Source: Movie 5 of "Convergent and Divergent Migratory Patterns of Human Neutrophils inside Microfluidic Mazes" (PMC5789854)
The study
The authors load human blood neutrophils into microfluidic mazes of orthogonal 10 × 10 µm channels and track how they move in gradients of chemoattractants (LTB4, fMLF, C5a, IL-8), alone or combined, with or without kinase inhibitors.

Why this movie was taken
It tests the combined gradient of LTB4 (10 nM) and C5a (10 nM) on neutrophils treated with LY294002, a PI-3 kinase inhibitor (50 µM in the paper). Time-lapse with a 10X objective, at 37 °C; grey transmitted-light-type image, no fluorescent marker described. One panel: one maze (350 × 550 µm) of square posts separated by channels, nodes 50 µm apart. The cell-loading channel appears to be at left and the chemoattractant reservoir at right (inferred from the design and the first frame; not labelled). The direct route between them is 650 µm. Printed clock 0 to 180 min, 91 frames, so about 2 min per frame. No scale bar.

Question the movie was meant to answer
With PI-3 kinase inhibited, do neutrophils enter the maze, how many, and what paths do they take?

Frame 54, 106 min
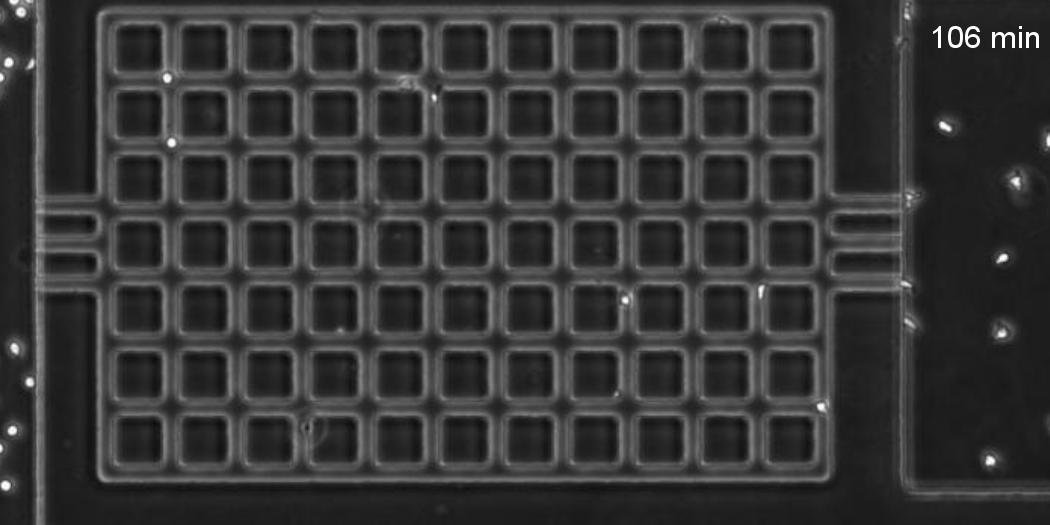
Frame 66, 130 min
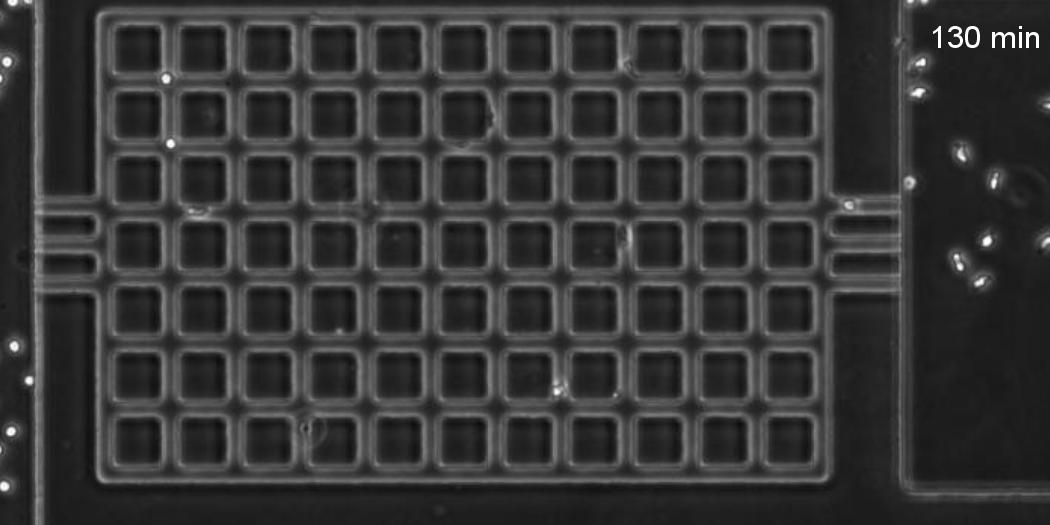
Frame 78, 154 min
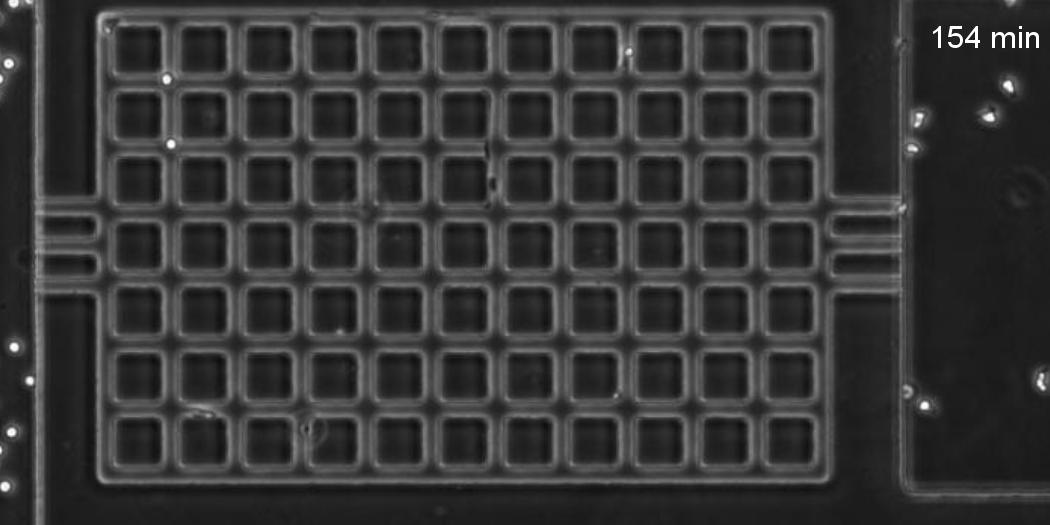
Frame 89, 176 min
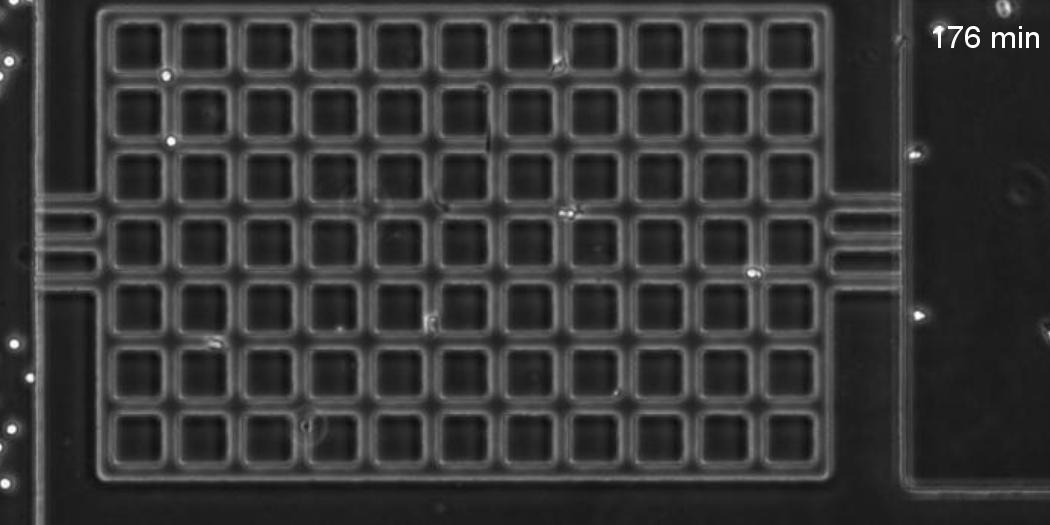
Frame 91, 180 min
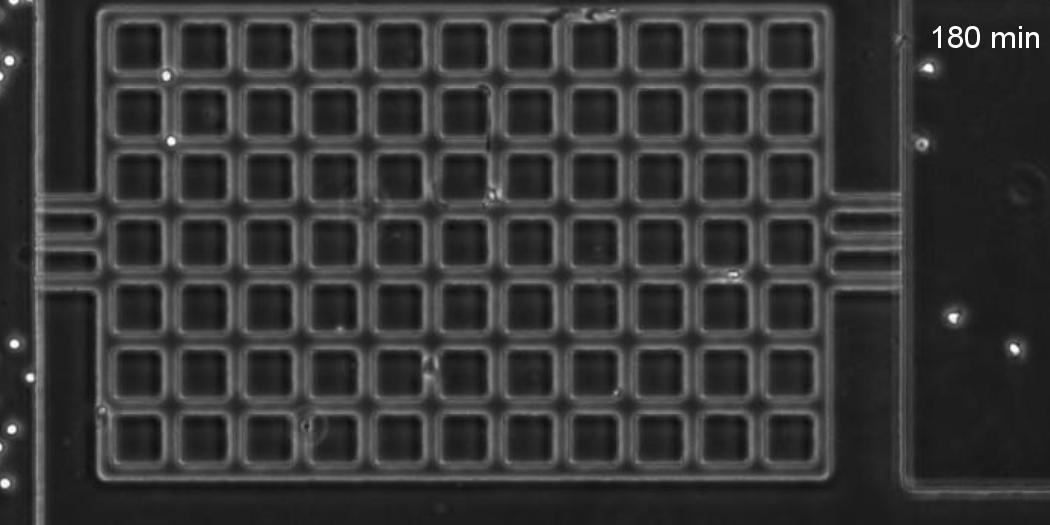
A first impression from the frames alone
Neutrophils re-enter the maze from the chemoattractant reservoir. Seen: a cell occupies the reservoir end of the lowest exit passage at about 120 min and its maze end by 122 min, when no cell inside could have supplied it. It later goes back out. Two more enter through the uppermost passage by about 158 and 168 min, and one then runs back along a midline row. Inference: cells that reached the source are crawling away from it. This could be gradient collapse, receptor desensitisation, LTB4 released by cells left in the maze, true reverse migration or random exploration. A 10 µm passage is a small target in an open reservoir, so repeated use of the uppermost outlet is worth testing against chance.

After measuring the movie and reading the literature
Some neutrophils crawl back out of the source
Late in one movie three white blood cells that were in the attractant pool crawled back into the maze, in the same hour in which cells inside the maze stopped advancing on the pool; what caused either is untested.

Untested, to begin with: this movie has no gradient tracer and no untreated twin, and neither a random-walk simulation nor hand-tracking of every cell was done. The event is seen; its cause is inferred.

What the first reader described is there. Three neutrophils enter the maze from the attractant reservoir and can be followed at 2-min steps. The first goes in by the lowest passage at about 120 min, makes a short loop and leaves by the uppermost passage at about 132 min. The second and third enter by the uppermost passage at about 156 and 166 min and go on into the maze. Two more go partly in. Kymographs agree and drift is too small to matter.

In the same hour the cells in the maze stop advancing. Net velocity toward the reservoir is 6 to 9 um/min up to frame 55, then -2.1 [-5.1, 1.1] and -1.5 [-3.6, 0.2], with step speed nearly unchanged (automatic links). A cell inside the maze also reached an exit at frame 70 and turned back. Wandering after lost guidance is therefore the best reading, at about 55%.

Several measurements go against a simple version of it. The right half drifts slightly away from the source late (-2.5 [-4.4, -0.8]), which leaves room for reverse migration, though re-entering cells add to it. Chance entry fits this movie (5 entries, 3 full, for 70 wall-adjacent cell-frames; mouths are about 8% of the wall) but not the others: 0 clear for 145 in untreated LTB4 (Movie 1), 1-2 full for 237 in Movie 4. Movie 4 had almost no bias throughout, so lost guidance alone does not set the frequency. The favoured outlet is 2 of 3, p = 0.26.

Re-entry repeats in 1 of 2 movies read closely. Both positive movies carry LY294002, but attractant and cell density differ too, and right-half bias also fades in untreated Movie 3. A drug effect cannot be claimed.

Why guidance fades is open. The paper reports dye gradients lasting >3 h. The same laboratory's PMC5507070 found recruitment ending near 90 min as gradients stopped changing, and saw three neutrophils leave in 200 reservoirs over three repeats. That makes this a new case of a known kind.

The paper itself does not report it: Fig. 8B sorts cells into maze or reservoir, and Fig. 7E has no time or direction. The use of the finding is a modest caution: in this movie arrival in the reservoir was not final for at least three cells.

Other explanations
1. Selection (about 20% as the main cause): directed cells have left and the maze holds C5a-type exploring cells. For: the paper finds C5a exploratory. Against: it explains the maze bias but not cells that had already crossed.
2. True reverse migration, down the gradient (about 10%). For: right-half velocity -2.5 [-4.4, -0.8] late. Against: 1 of 3 re-entering cells came back out; those cells add to the leftward steps; reservoir cells average -1.2 +/- 0.8 um/min (SEM).
3. An LY294002 effect (about 8%). For: both movies with clear cases have the drug, and 3/70 here against 0/145 wall-adjacent cell-frames in untreated Movie 1. Against: attractants and cell density differ, cell-frames are not independent, one movie each, and bias also fades in untreated Movie 3.
4. LTB4 from cells left in the maze (about 5%). For: cells B and C share a junction at frame 86. Against: one meeting; not testable here.
5. Artefact or mistaken origin (about 2%): each of A, B, C is seen at the reservoir mouth, then in the passage, then at the maze end.
6. Preference for the uppermost outlet: 2 of 3, p = 0.26, not supported.

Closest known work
PMC5507070 (opened), same laboratory: human neutrophils and fMLP reservoirs; "We observed only three neutrophils leaving the reservoir" (N=3 repeats, 200 reservoirs), in a design meant to keep cells in; recruitment plateau near 90 min matched to gradient stabilisation. Same: cells leaving a source reservoir; recruitment ending at a similar time. Left as new: paths of 3 cells after leaving, one out-and-back by another passage, under LTB4 + C5a + LY294002, together with loss of net advance in the maze.
PMC5789854 (the source, opened): cites bidirectional migration to C5a and IL-8; nothing on cells that reached the reservoir.
PMC8595366 (abstract only): reversal of HL60 cells in channels, not exit from a source.
Retrotaxis of confined human neutrophils is recalled from memory; the search did not return it, so it is only a lead, and may make this still more ordinary.

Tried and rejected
Stage drift and repeated frames. A first velocity estimate that dropped exit steps was biased leftward near exits and was replaced by steps starting in central columns wherever they end; the fall in bias remained. Two crowded passage scenes (main frame 48; Movie 1 frame 59) looked like re-entries and fit ordinary exits. Uppermost-outlet preference: not distinguishable from chance. Chance entry by geometry: near the count in this movie, but it overpredicts Movies 1 and 4, so it is not claimed as a match. Not done: random-walk simulation, hand-tracking of all cells, velocity without the re-entering cells, scoring of Movie 3.

